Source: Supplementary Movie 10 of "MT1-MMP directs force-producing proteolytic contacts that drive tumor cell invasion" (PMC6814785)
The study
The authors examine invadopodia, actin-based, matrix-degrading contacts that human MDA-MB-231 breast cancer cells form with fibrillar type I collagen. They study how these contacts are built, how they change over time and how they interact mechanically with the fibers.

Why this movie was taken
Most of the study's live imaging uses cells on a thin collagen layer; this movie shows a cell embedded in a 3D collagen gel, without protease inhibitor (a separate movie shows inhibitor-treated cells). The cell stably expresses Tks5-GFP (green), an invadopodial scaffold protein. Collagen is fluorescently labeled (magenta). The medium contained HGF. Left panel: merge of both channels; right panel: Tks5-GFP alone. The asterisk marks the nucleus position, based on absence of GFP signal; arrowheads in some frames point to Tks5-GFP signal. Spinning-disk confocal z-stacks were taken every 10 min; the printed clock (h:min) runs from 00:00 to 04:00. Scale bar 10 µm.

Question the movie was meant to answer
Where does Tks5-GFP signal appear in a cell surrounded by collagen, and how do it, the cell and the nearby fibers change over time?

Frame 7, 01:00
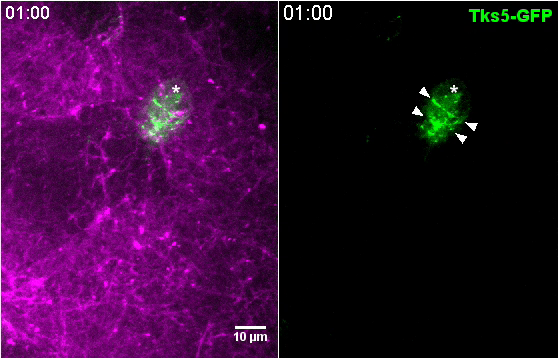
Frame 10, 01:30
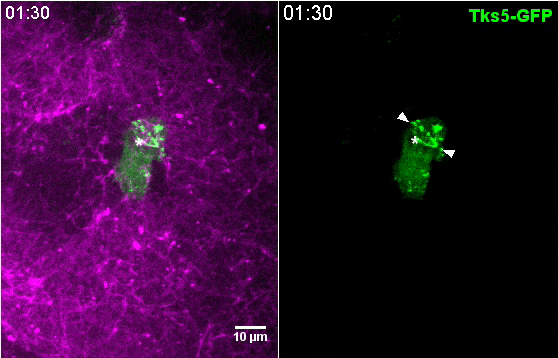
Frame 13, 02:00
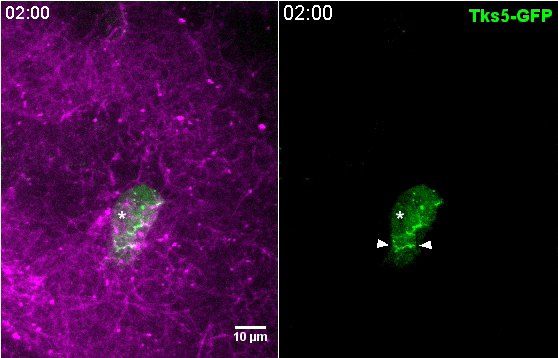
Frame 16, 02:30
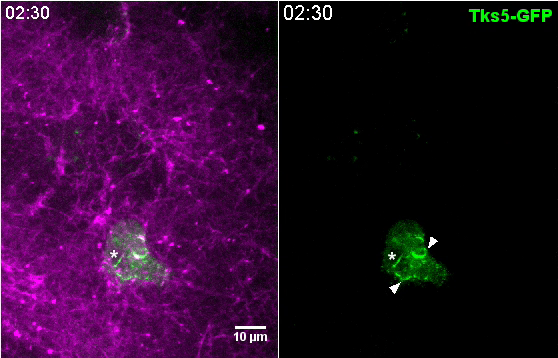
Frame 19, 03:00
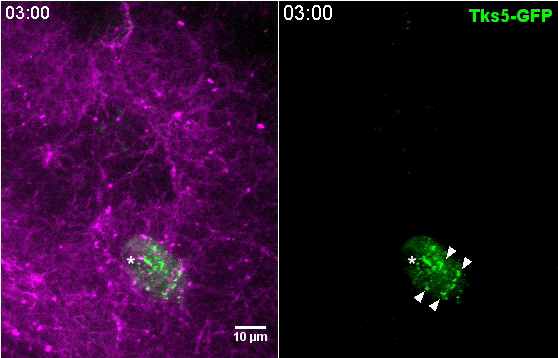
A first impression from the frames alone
Tks5 contacts coarsen from a line or bar into fragments or clusters just before three nuclear surges. At three constrictions, reorganization of the Tks5 structure precedes or overlaps a nuclear surge. Two lines (01:00-01:10) become thick clusters at 01:20, and the nucleus surges at 01:30. A transverse line (02:00) becomes segments (02:10) and clusters (02:20), and the nucleus surges at 02:30. A bar (03:20-03:30) is fragmented at 03:40, and the nucleus surges at 03:50. The change could report yielding of the ring, as contacts gather on recoiling or severed fiber pieces, so Tks5 shape might predict passage. It could also be maturation unrelated to fiber failure. Only three cases exist, from one cell at 10 min sampling. The order is seen; the mechanical meaning is inference.

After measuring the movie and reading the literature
Contact shape does not reliably foretell nuclear jumps
In the one invading breast cancer cell that could be tested, a scaffold-protein line clearly broke up before only one of three large nuclear jumps, so contact shape is not shown to foretell nuclear passage.

The decisive tests are missing: there is one cell, 10 min sampling, no nuclear label and depth data at one time only. Within that limit, a clear line-to-fragments change precedes 1 of 3 large nuclear jumps, so the proposed rule is not supported.

A breast cancer cell squeezing through collagen builds Tks5-rich contacts on fibers around its front. The first reader proposed that these change from lines to clusters just before the nucleus surges.

The jumps are real: 14.3, 15.8 and 17.8 µm, ending at 01:30, 02:00 and 02:30, with the cell centroid moving too. The finding omits the 02:00 jump, which follows mainly puncta and short arcs, and counts 03:50, where the step is an ordinary 5.9 µm.

The shapes agree only in part. At 01:00-01:10 clusters already lie beside the line, and the largest contacts then thin. Movie 9, a depth scan of this cell at 01:30, places clusters at about 4-6 µm and a collagen-bound ring segment at about 9-11 µm, with the nuclear shadow on both sides of the ring line at z=8. So part of a ring is intact at the end of that jump. The scan cannot show 01:20, and the clusters might be another part of the same ring.

The second case holds as an observation: a line becomes two blobs, then the nucleus jumps. Their spacing is constant, so recoil is not shown, but a fast recoil could be missed. A third bar breaks before an ordinary step. Another bar breaks by 03:10 without a >10 µm jump, although the next step, 5.4 µm, is close to the finding's third surge, so this counterexample is ambiguous.

Line length does not predict the next nuclear step. Several measures do go the other way: contacts become thinner, dimmer and, at a low threshold, more numerous before larger nuclear steps. Those are uncorrected and partly post hoc; thinning precedes 2 of 3 jumps (p=0.16), and contact intensity does not predict cell or rear movement. In one inhibitor-treated cell contacts thin without large nuclear steps.

The paper already shows Tks5 lines breaking when fibers rupture on thin collagen, so fragmentation on a failing fiber is a known event that might explain case 2. Legrand and colleagues report slower melanoma migration during invadopodia activity. What is seen is continual rearrangement and three jumps. That turnover, fiber failure or open gel space causes either is untested.

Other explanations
(1) Fiber yielding breaks the line and frees the nucleus (the finding). For: case 2 (1 of 3 jumps); thinning trend; Movie 2 beading then break-up (1 event watched) and Fig 2c-d (85 events). Against: ring segment intact at 01:30; constant blob spacing in case 2; no severed fiber resolved in 3D; the 02:00 jump without a preceding line collapse. About 0.2, mainly case 2.

(2) Gel geometry sets jumps. For: at 01:30 a collagen-poor lumen adjoins the nucleus (12-22 at z=4-8 versus 78-102 in gel at right); that path is relatively dark from the start (0.88-0.98 of field median in early frames). Against: the 02:30 jump enters a dense projected path (about 1.5), and whether the lumen was there before the cell in 3D is unknown. About 0.35 as contributor to the first jump only; not exclusive.

(3) Contact loss linked to a faster migration phase. For: thinning trend; PMC10006204. Against: contact intensity does not predict cell or rear steps; many tests. About 0.2 as contributor.

(4) Measurement effects: hand-placed asterisks, arrowheads masking pixels, up to 11 saturated GFP pixels, compression, and median GFP falling from a peak of 84 to 46. They cannot explain the three large jumps, which the centroid shows too, but can affect shape metrics.

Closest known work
Nearest: PMC6814785 (source; opened, passages and Figs 2, 8). Same: this cell, rings on constricting fibers, and Tks5 lines breaking up with fiber rupture in 2.5D. Left as new: only a possible 3D instance before a nuclear jump, n=1 episode, fiber failure unseen.
PMC6015082 (opened, passages): collagenolysis and invadopodia ahead of a confined nucleus, nuclear tracking; no Tks5 shape-to-jump timing found.
PMC10006204 (opened, passages): nuclear speed lower during invadopodia activity, recovering after disassembly (45 cells); 2D gelatin melanoma, not 3D rings.
PMC8130409 (opened, passages): review describing rings or ring segments ahead of the nucleus.
PMC3691458: tried, not in the open collection; not used as evidence.
PMC7480108: abstract only, not opened.

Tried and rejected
Line length, skeleton length, straight-ridge length, component count, width, area and intensity at several thresholds against the next step of asterisk, centroid and rear edge. The thinning relation was not promoted: dozens of tests, cut-off chosen afterwards, 23 intervals. Recoil in case 2: blob spacing did not increase, though 10 min sampling could miss a recoil that in 2.5D is mostly over within about 3-5 min. Automatic nuclear-hole detection in Movie 9 was clean only at z=5-8. Not run: blind scoring by several observers; replication in other cells; any 3D test at 01:20 or in cases 2 and 3.

